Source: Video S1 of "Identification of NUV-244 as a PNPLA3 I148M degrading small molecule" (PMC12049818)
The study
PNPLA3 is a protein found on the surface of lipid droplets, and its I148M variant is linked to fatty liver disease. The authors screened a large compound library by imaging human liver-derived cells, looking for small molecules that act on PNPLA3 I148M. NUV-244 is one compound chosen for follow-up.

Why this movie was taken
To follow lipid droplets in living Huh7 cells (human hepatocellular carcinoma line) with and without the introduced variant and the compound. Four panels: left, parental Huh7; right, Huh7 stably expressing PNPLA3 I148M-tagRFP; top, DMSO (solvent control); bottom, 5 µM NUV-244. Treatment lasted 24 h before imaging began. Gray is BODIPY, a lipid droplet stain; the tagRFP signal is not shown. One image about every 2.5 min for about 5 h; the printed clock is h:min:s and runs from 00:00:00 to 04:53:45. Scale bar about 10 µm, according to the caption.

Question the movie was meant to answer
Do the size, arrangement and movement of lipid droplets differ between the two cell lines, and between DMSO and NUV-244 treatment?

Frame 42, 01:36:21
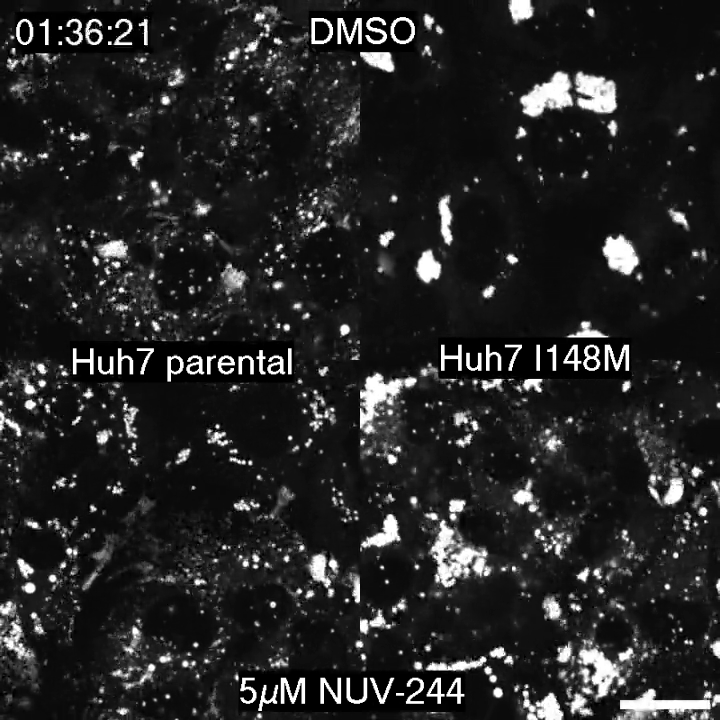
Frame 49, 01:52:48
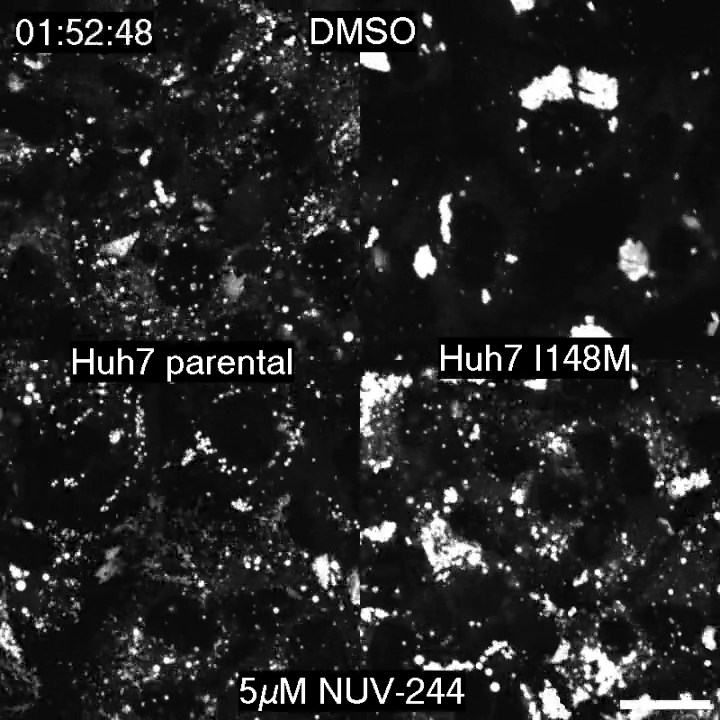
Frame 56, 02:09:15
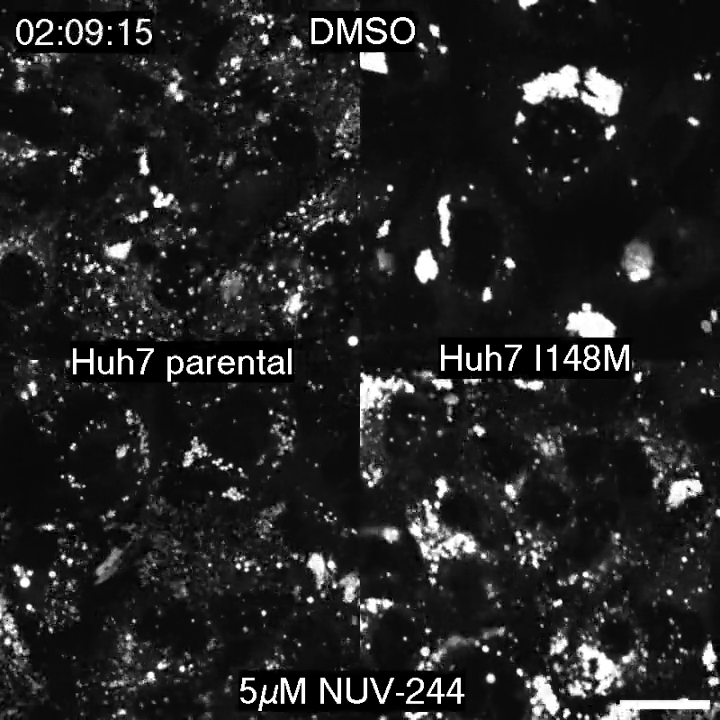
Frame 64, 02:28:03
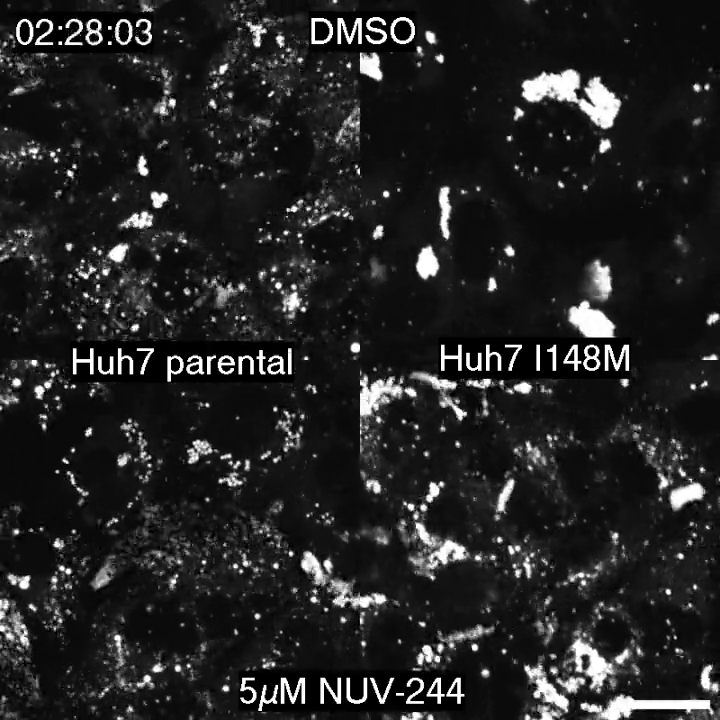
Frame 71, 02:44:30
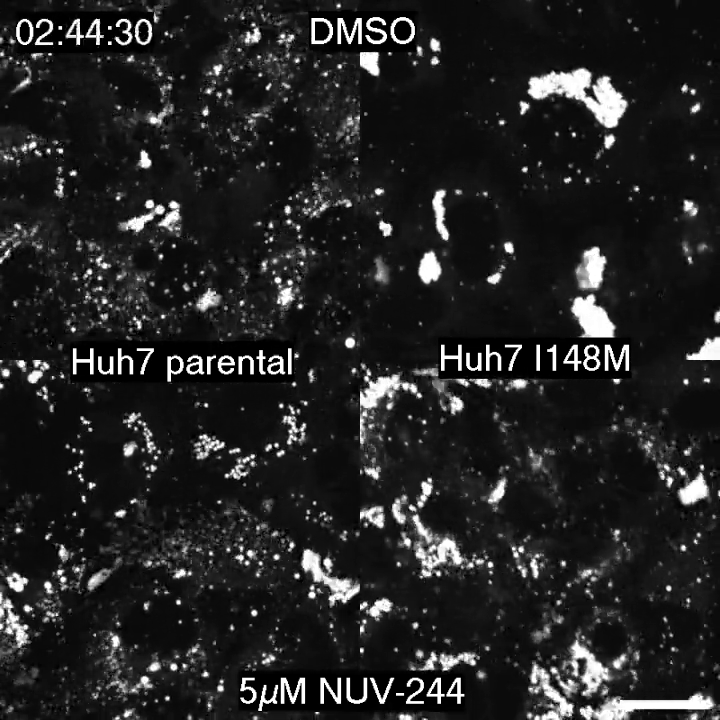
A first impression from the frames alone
A variant-bearing droplet mass passes through a probable cell division in one piece and goes to only one of the two bodies. Frames: the nucleus beside the oval loses its outline from about frame 38, the cell becomes hazy and narrows around frames 58-61, and by frame 64 a dark gap separates a body with the whole oval from one holding only small droplet groups. The oval stays compact and knobbly throughout. Established knowledge: the interphase microtubule array is replaced by the spindle and the Golgi fragments during mitosis. Inference: if this is a division, a perinuclear microtubule focus or an intact Golgi is not needed to hold these droplets together, which favours direct droplet-droplet attachment. Clustering would also hand neutral lipid very unequally to the daughters, a possible source of cell-to-cell variation. The earlier notes mention the division but do not use it as a test of the tether. DNA is unlabelled and this is one cell.

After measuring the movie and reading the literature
Dividing cell passes its fat-droplet clump to one daughter
In one probable cell division (1 of 1 followed) in liver-derived cells carrying the fatty-liver variant of PNPLA3, the largest clump of fat droplets was in one piece before and after and ended up in one daughter, but what held it together was not tested.

The test that the tether idea needs was not possible: there is no DNA, tubulin or Golgi marker, no drug, and no second division to compare. What follows is 1 division, 1 large clump.

Cells making PNPLA3 I148M gather fat droplets into clumps beside the nucleus. One such cell loses its nuclear outline at frames 38-42, narrows at frames 59-61 and is two bodies by frame 64, about an hour later. A new nucleus appears in the right-hand body by frames 84-98; one beside the oval clump is only faint. This is very probably a division (about 92%).

The oval is one clump of similar size and outline before and after: 945-1070 px, then 890-1030 px, overlap 0.85-0.86. Between about frames 56 and 70 it is partly out of focus, and at frame 64 overlap falls to 0.56, so unity there is inferred. It ends up on one side only.

Several results limit the claim. Of three other large clumps, in cells that did not divide, two also stayed whole and one split at times: the oval is no more cohesive than usual. The mother had a second, smaller clump; it vanished from focus at frames 54-64, and afterwards the right daughter has one clump and a group that gathers from small pieces. Whether that clump held together cannot be judged. The oval is 70-79% of the clump area in the two daughters, in clipped single sections, so the true lipid ratio is unknown. The mass below the oval is a neighbour's.

The mechanism is untested. Spindle poles are microtubule foci, and aggresomes cross mitosis whole at one pole (PMC1750924). Droplets themselves can take on mitotic microtubule-organizing proteins (PMC9561781). Passive crowding over one hour is also enough. Cohesion without microtubules is plausible, since nocodazole leaves Plin1 clusters tight (PMC3692517), but that paper already makes the point by direct test. A role for the variant is not shown, as no dividing control was found.

The source paper describes clustering, mentions dividing cells in Video S1 under NUV-244 and plots slower growth of I148M cells, with nothing on clump fate in division (Figures 1-6 and Figs S2-S5 viewed). What is left as new is small: one I148M clump followed through one probable division. It is a new case of a known kind, worth counting in many marked divisions.

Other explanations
1. Clump held at one spindle pole (aggresome-like). For: goes to one daughter; precedent PMC1750924. Against: no pole marker; clumps are also found in the other daughter. About 25%; can coexist with cohesion.
2. Passive persistence of a crowded mass. For: division lasts about 1 h; 2 of 3 non-dividing large clumps hold together as well. Against: 1 of 3 opened and split in the same period. About 35%.
3. Rounding, focus drift or overlap instead of division. For: droplets blur or vanish at frames 54-64; no DNA label; left nucleus weak. Against: two bodies last over 2 h, new nucleus on the right. About 7%.
4. The oval partly broke up and re-formed while out of focus. For: IoU 0.56 and about 55% of its area at frame 64. Against: one bright body in every frame, outline returns to 0.85-0.86. About 12%.
5. Inequality exaggerated by saturation and one optical section. For: small or out-of-plane droplets not counted. Against: stable 70-79% in 15 sampled frames. Direction right about 80%; size unknown.

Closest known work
Nearest: PMC3692517 (opened by keyword). Same: droplet-coat protein (Plin1) makes tight perinuclear clusters that keep their form when nocodazole removes microtubules. Differs: interphase, Plin1; no division in the passages read. It already covers the mechanism by direct test. Left as new: one PNPLA3 I148M clump followed through one division.
PMC1750924 (opened by keyword): aggresomes inherited whole by one daughter at one spindle pole. Protein aggregates, not droplets.
PMC9561781 (opened by keyword): droplets in mitotic liver cancer cells act as microtubule-organizing centres after Trip13 loss. No inheritance ratio in passages read.
PMC5407891 (opened by keyword): film of droplet-laden 3T3-L1 cells dividing; no unequal sharing in passages read.
PMC11067037 (opened in part): endogenous I148M raises droplet-Golgi contacts; no mitosis test in parts read.

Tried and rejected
Splice, duplicate or stage shift: rejected. Threshold 130 merged oval and lower mass from frame 94; replaced by watershed. First right-side lipid count took in an unrelated mass; replaced. The lower mass as part of the dividing cell: rejected. My earlier use of the top clump as sole comparison was selective: across three large non-dividing clumps, two are as whole as the oval. In a check the top clump's area at frames 48-56 counts only one of its two pieces; a check counts both. In a check the oval rows from frame 74 include the touching neighbour, and the object at row 357 is panel lettering; both ignored. Clumps of 150-400 px in a check were not used, being at edges, next to the label or out of focus. Second-clump continuity tested and found untestable. Ten searches found no paper on PNPLA3 clumps in mitosis.

